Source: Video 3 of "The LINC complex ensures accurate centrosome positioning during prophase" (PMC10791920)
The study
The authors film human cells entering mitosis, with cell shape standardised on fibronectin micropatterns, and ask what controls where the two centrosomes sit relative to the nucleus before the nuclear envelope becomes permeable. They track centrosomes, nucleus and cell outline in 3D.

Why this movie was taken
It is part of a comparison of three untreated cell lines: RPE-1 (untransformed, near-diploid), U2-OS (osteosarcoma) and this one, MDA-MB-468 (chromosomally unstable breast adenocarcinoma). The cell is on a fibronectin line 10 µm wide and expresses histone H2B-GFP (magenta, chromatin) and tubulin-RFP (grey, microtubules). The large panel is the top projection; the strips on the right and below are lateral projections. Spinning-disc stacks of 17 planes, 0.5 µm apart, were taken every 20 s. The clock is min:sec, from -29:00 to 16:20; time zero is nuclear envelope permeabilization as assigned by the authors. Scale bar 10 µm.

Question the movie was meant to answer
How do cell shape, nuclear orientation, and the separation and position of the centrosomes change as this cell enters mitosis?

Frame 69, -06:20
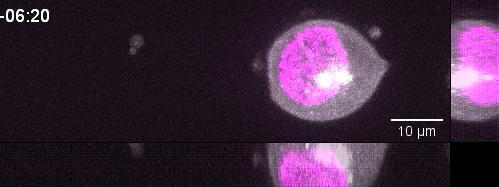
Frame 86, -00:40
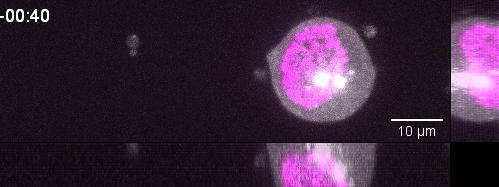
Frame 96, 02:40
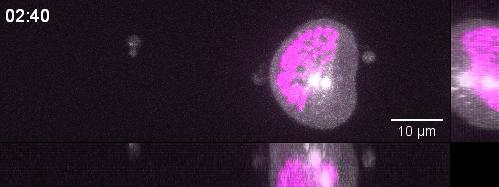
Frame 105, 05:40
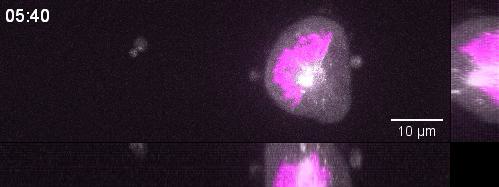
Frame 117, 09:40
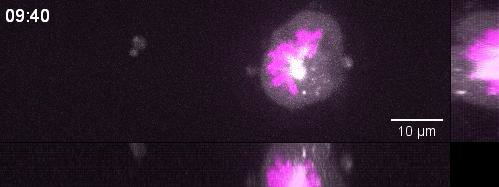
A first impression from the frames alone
Out-of-plane centrosome axis set before permeabilization appears to be inherited by a steep spindle. Seen: the newly split pair lies nearly in plane along the line at -06:20, tilts to about 45° by -00:40 and about 65° by 02:40 at a 3D separation of 4 to 5 µm, always on one side of the nucleus. The final tubulin mass is tall and oblique with no edge-on plate. Inference: the tail-side aster climbs the nuclear flank instead of circling to the opposite side, and the spindle keeps that axis. On an adhesive line one would expect retraction fibres to favour a spindle in the substrate plane, so this orientation is worth explaining. Top-view distances alone would wrongly suggest that the centrosomes re-approach.

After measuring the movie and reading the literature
Centrosome pair tilts steeply; spindle inheritance unproven
In this one breast-cancer cell the line joining the two centrosomes tips steeply out of the substrate plane as the nucleus opens, but the upper centrosome then leaves the imaged volume and is not identified again, so the movie cannot show that the spindle kept that direction.

The decisive test cannot be run on this movie: the upper spindle pole is never identified after about 04:00, and there is only one MDA-MB-468 cell. Inheritance of the axis is untested.

What is seen, in 1 of 1 cell, is the early tilt. The newly split asters stay on the tail-facing flank of the nucleus, and the axis between them tips from about 21° at -06:40 to 47° at -00:40, 49° at time zero and 58° at 02:40, while 3D separation grows from 3.7 to about 5.5 µm. A second method gives 52° and 61° for -00:40 and 02:40. The approach in the top view is projection. Debris keeps its depth, so this is not drift; but the basal aster may be cut off by the stack face, so values are good only to several degrees or worse.

The pair is near the plane in 3 of 4 other movies, which differ in line, pattern and treatment. The fourth, an RPE-1 cell with a disrupted LINC complex, is steep by eye, so steepness is not special to this line or to the adhesive strip.

Why the aster rises is open. A bright punctum beside it rises 1.6 µm while the aster rises 2.6 µm, and the lower chromatin edge rises too. Some of the lift may be bulk movement during rounding, and some may be active; neither was tested.

The late reading is compromised. Between 13:00 and 14:00 the stack was moved by about 5.6 µm, and the mass looks suddenly tall because more of it comes into view. Joining both depths gives a tubulin body that widens from a basal apex to a maximum near 11 µm and then narrows slightly. Its centreline is about 74° from the plane. That leans towards a steep bipolar spindle, but a monopole or bent spindle remains possible, and clipped red makes the missing plate weak evidence. The late proxy lies 33 to 45° from the axes at -00:40 to 03:20, as close as chance gives 16 to 29% of the time. That does not support inheritance.

The paper prints this cell with side views, reports poor adhesion and incomplete separation, and its authors call vertical pairs common in RPE-1. Tilted spindles after weakened integrin signalling are known. The case is ordinary in kind; what remains is a caution about projection and an unmarked refocus.

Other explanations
These overlap, so the probabilities do not add to one.
1. Inherited axis (about 20%). For: early and late axes are both steep; the closest match is 33° at 02:40. Against: angles are 45° at -00:40, 44° at 00:00, 33° at 02:40, 41° at 03:20 (63° at -06:20), and random axes would match that well 29, 28, 16, 25% (55%) of the time; the apical aster is never identified again after about 04:00; 1 cell.
2. Monopole or collapsed poles at the end (about 20%). For: only one pole is seen after about 04:00, chromatin is an open shell, still prometaphase-like at 16:20. Against: asters were 5.5 µm apart when last resolved; the mass passes a maximum width; the hollow yz profile resembles bipolar spindles seen side-on in V2 and V5.
3. Bent or multipolar spindle (about 10%). For: J-shaped xz profile and lobes in the top view. Against: no third focus resolved.
4. Mostly active movement of the aster along the envelope (about 30%). For: it rises more than chromatin edge and punctum. Against: both of these rise too. No motor was perturbed in this cell.
5. Drift or refocus makes the tilt (under 3% before 03:20). Against: both asters are in one stack and debris depth is fixed. Refocus does explain the sudden tall mass.

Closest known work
Nearest opened: PMC10791920 (source). Same cell, incomplete separation and random position, oblique pair in Fig 1A, vertical pairs called common in RPE-1 in the rebuttal. Left as new: only the time course of tilt in this one cell and the warning about projection and refocus.
PMC4323648 (opened in passages): ILK siRNA raises HeLa metaphase spindle angle from 4.8° to 16.0°, and blocking beta1-integrin randomizes it. Same: adhesion and tilt from the substratum. Differs: line, stage, no prophase history.
PMC8014196 (opened in passages): review of centrosome positioning on the short nuclear axis; no axis inheritance in the passages read.
PMC7262599 (search opening only): separated centrosomes congress under the flat nucleus.
PMC4958339 (search opening only): fly wing-disc spindle angles vary widely in prometaphase and metaphase and do not reliably predict division orientation.
PMC3291198 (Magidson 2011): cited by the authors, not opened.

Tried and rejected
Drift as source of the tilt: rejected by debris depth. Red-minus-green chromatin to look for a plate inside the tubulin mass: abandoned, red is clipped. Aster fits after 03:20: discarded, stack edge. V2 frame 93 tilt: discounted, averaged across a refocus. A claimed change of in-plane direction between early and late axes: dropped, since a nearly vertical proxy has a poorly defined in-plane direction. Shifts of 3 px in a check outside the jump clusters: treated as strip interpolation (inference).

